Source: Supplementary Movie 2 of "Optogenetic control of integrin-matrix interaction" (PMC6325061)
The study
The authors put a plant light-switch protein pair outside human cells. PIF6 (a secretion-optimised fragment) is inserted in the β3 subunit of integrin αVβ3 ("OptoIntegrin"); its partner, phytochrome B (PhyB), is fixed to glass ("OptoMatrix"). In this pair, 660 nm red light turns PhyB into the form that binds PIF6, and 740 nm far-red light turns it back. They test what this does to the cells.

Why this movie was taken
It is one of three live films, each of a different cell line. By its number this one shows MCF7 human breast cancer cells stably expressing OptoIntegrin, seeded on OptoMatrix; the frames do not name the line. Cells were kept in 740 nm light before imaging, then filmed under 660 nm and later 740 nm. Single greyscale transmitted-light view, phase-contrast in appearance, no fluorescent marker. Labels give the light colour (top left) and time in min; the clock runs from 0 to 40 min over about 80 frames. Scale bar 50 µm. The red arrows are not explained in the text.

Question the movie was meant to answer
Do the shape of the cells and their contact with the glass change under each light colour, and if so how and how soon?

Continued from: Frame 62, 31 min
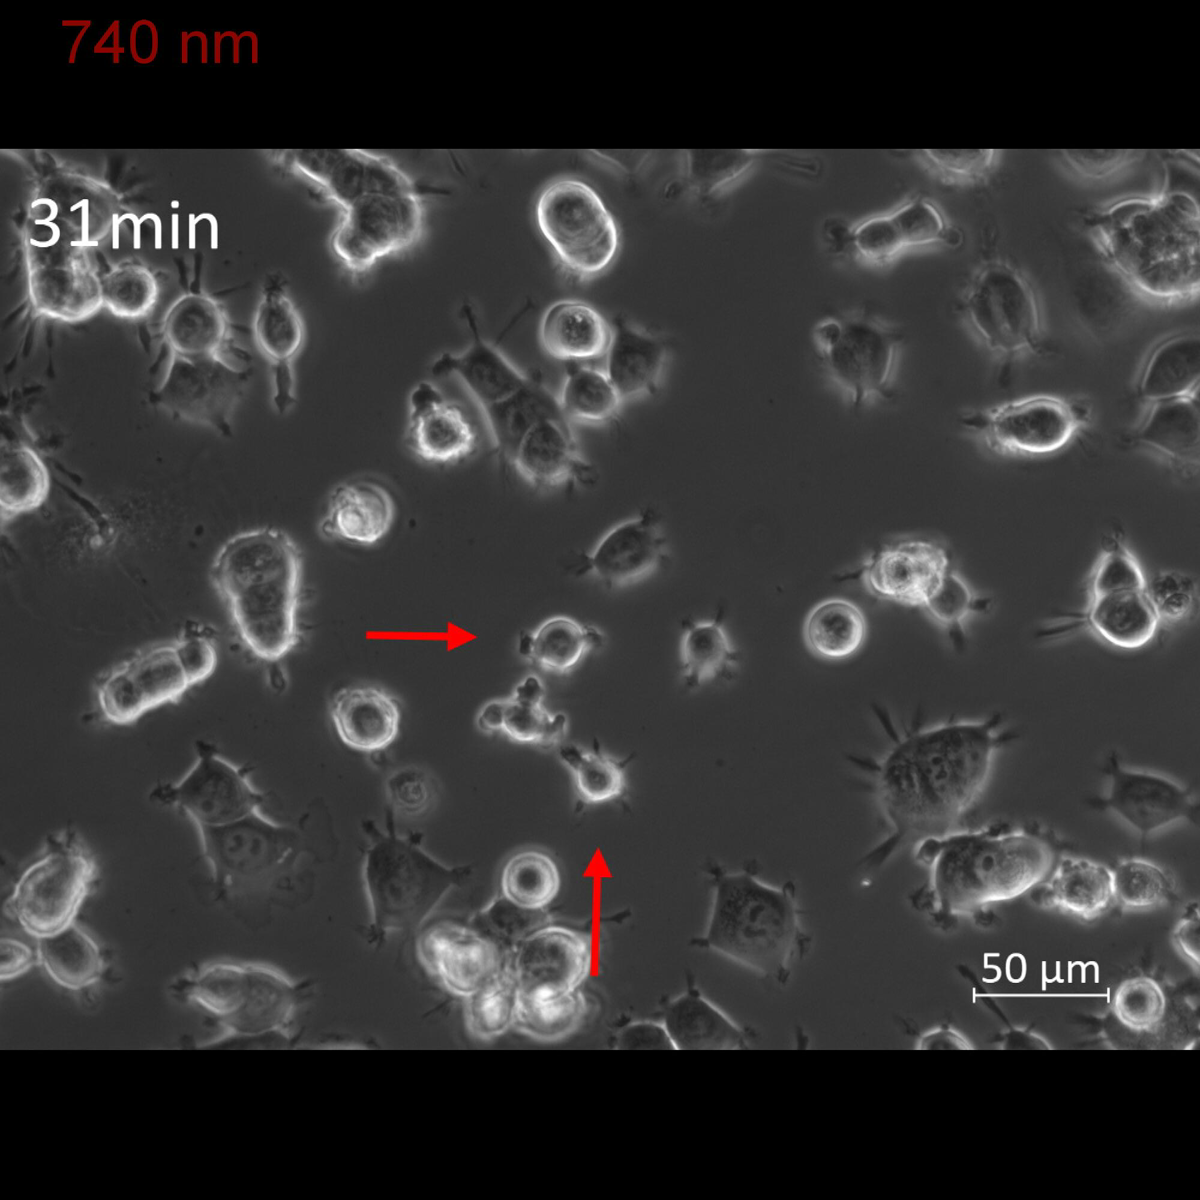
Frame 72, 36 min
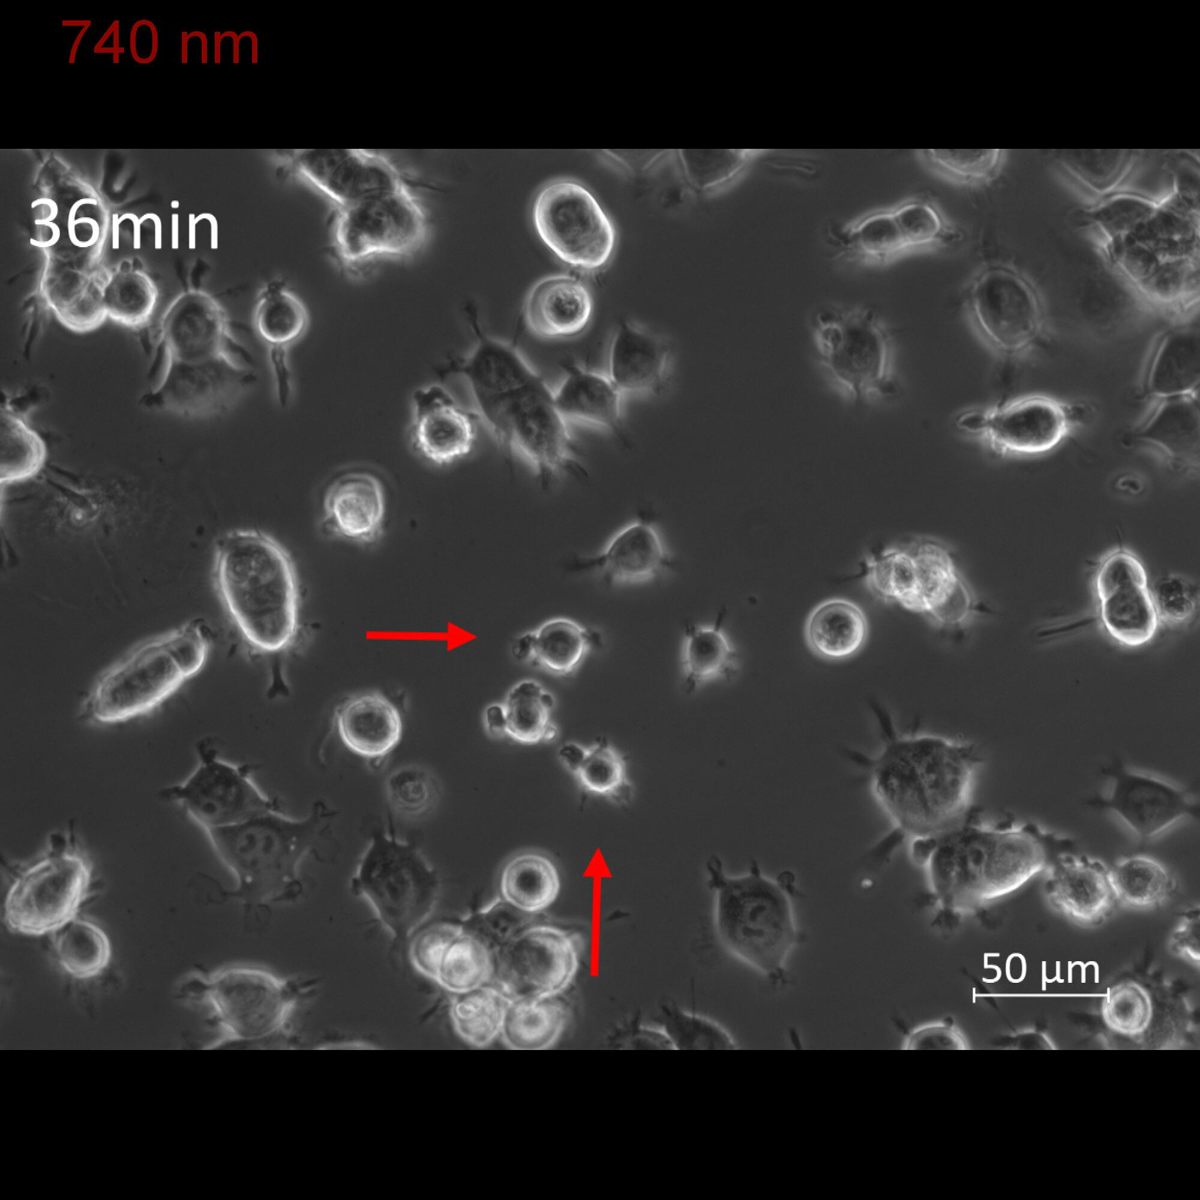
Far-red release continues in single cells, and grip that looked stable at 31 min now gives way in some, though the population as a whole stays about as spread as before. The large cell right of centre pulls in its right margin from about 32 to 34 min and rounds toward its remaining left-hand fingers, and the angular cell left of the bottom clump loses its long arms. Cortical tension probably keeps outpulling their last contacts. The four-cornered cell near the bottom narrows to a tapered body with club-ended feet at about 33 min, then partly regains its corners, so its contacts turn over rather than simply fail. The teardrop at upper left rounds up at about 33 min but leaves its thin tail behind, as expected of a retraction fibre.

The left-hand doublets smooth into ovals, as if cell–cell adhesion and cortical tension now set their shape.

Two central-group cells do the opposite, flattening and losing their halos, while the lower-left pair's lower cell extends arms. Native integrins or residual PhyB binding could support this; the film cannot separate them. The arrowed single cell and the pair's partner stay compact, while the outer cell's lobes keep rearranging.

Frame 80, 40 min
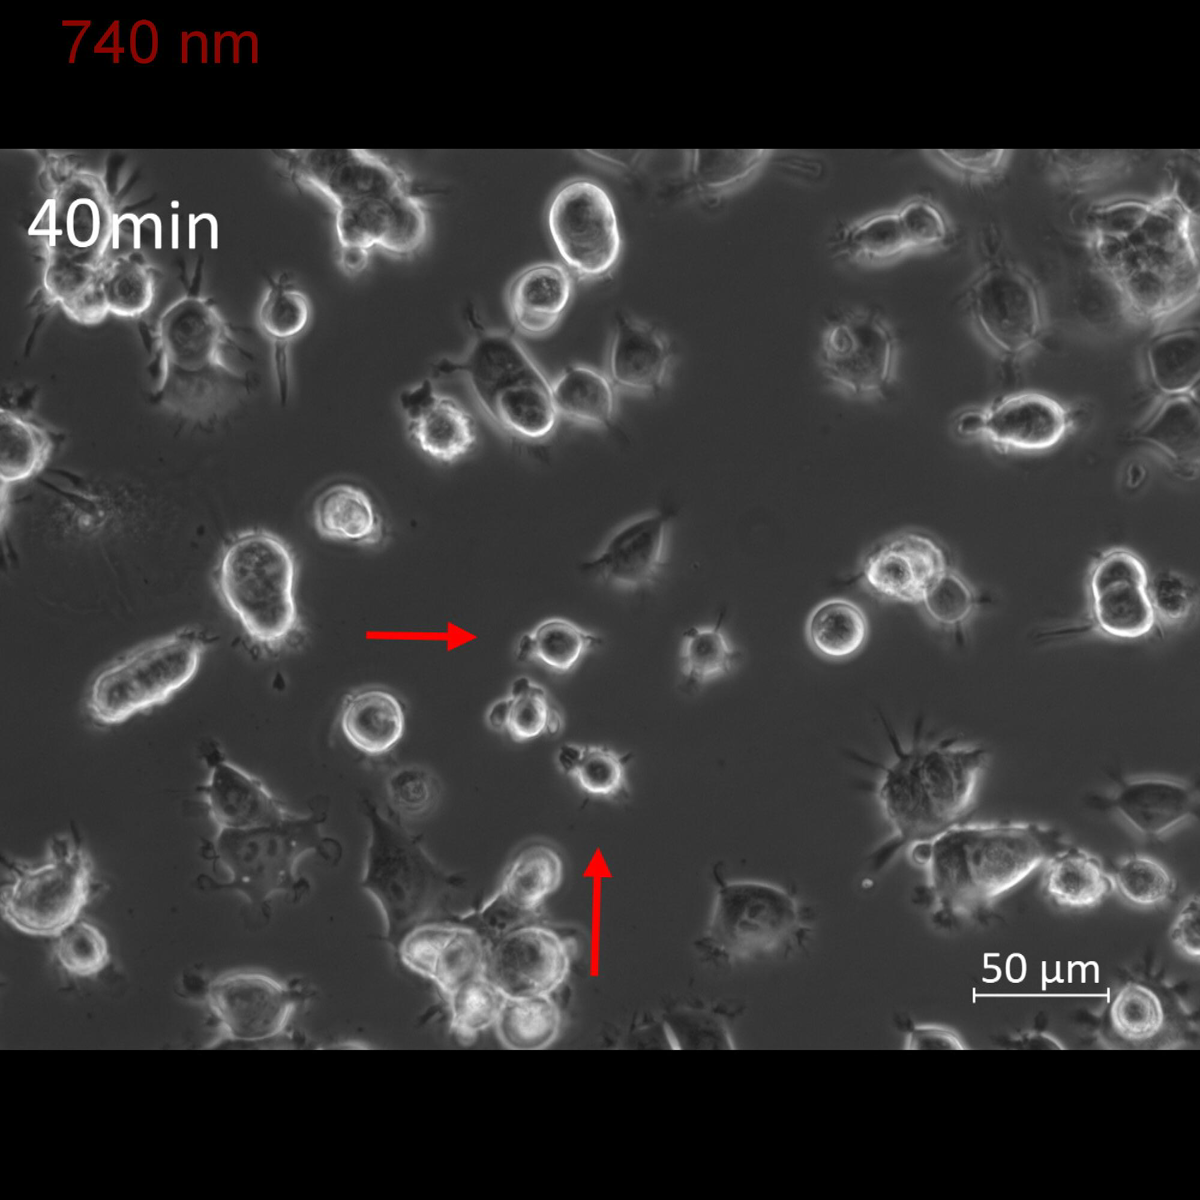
Far-red still releases cells one at a time, while a few cells keep or regain grip. The central doublet that had flattened by 36 min shows this: its lower cell draws in its edge from about 37 min, then snaps into a bright oval by 38 min, while its partner stays flat and tethered by its upper fingers. The 36 min flattening was therefore only transient for that cell. Tension probably built until its last contacts failed, while the cell–cell bond held. The upper left-hand doublet retracts its lower arm and leaves a dark spot, probably a shed adhesive foot, on the glass. The four-cornered cell near the bottom loses its lower foot and turns squat.

The angular cell to its left instead thins and draws out long arms, and the cell above the arrowed pair stretches into a spindle, so native or residual contacts still support spreading. The arrowed single cell and the pair's partner stay compact. Overall, spreading took minutes under red, recoil began promptly under far-red, and reversal remains incomplete after 20 min.

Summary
These cells, probably MCF7, use OptoIntegrin to link the PhyB-coated glass to their actin cytoskeleton. Red light should let PhyB hold PIF6 and far-red should release it. After 740 nm light, most cells begin compact and rounded. Under 660 nm some grip within 2 min, and many flatten by 7–10 min. Dark, ragged fringes appear before the bodies sink, suggesting that actin protrusions set contacts before the cortex is drawn down. From about 10 min edges draw into separate arms, and by 18 min flat, many-armed cells prevail, although some cells never spread and others already retract. Steady red light therefore supports a contest between adhesion and contraction.

Far-red, from about 20 min, makes several cells recoil in its first frame. Most of the net rounding is over within about 2.5 min; afterwards single cells still let go, leaving spikes and thin tails that are probably retraction fibres, but others respread, so the two nearly balance. At 40 min many cells are compact, and some stay flat or have spread again.

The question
Yes: cells spread under red light and round up under far-red. Taking the area of bright halo as a measure of thick, rounded bodies, half of its fall under red takes about 5–6 min, but half of its rise under far-red only about 1–2 min. Release is thus faster than spreading, yet it recovers only about 40% of the loss (compare 0, 7, 18, 23 and 40 min). The movie answers the shape question clearly, but contact with the glass only partly, because phase contrast shows halos and tethers rather than adhesion sites. The light-timed recoil supports PhyB–PIF6 control, and the companion HEK-293T film also spreads in red and partly rounds in far-red. However, one light cycle without cells lacking PIF6 cannot exclude light effects or native adhesion, and some cells shrank before the switch. Nor does spreading alone prove integrin signalling: cells carrying PhyB on a non-integrin anchor also spread on PIF6 glass, without linking to the actin network (PMC6097145).

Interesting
1. Fingers and feet outlast far-red, as around the large cell right of centre, which keeps them to 40 min. In the non-integrin system, far-red detached all cells within 30 min (PMC6097145), so here something else may hold: residual PhyB bonds or native integrins. I am confident that they persist, but not why. Imaging tagged β3 and paxillin by TIRF, with native integrins blocked and PIF6-free controls, would help separate these.

2. Responses differ between neighbours: the cell left of the small cluster right of centre stays round throughout, while others spread at different times. Some late spreaders, as in that cluster and at lower left, first sat on top of another cell, so access to the glass explains part of it. OptoIntegrin level, viability or contractility could explain the rest, which is a guess. Measuring surface β3 and viability per cell, in sparse cultures, and inhibiting myosin would test it.

3. Under far-red, some left-hand doublets smooth into joined ovals, although other pairs separate. Cell–cell adhesion may outlast grip on the glass and, with cortical tension, set cell shape. I am moderately sure. Blocking E-cadherin should make released cells separate; inhibiting myosin should slow the rounding.

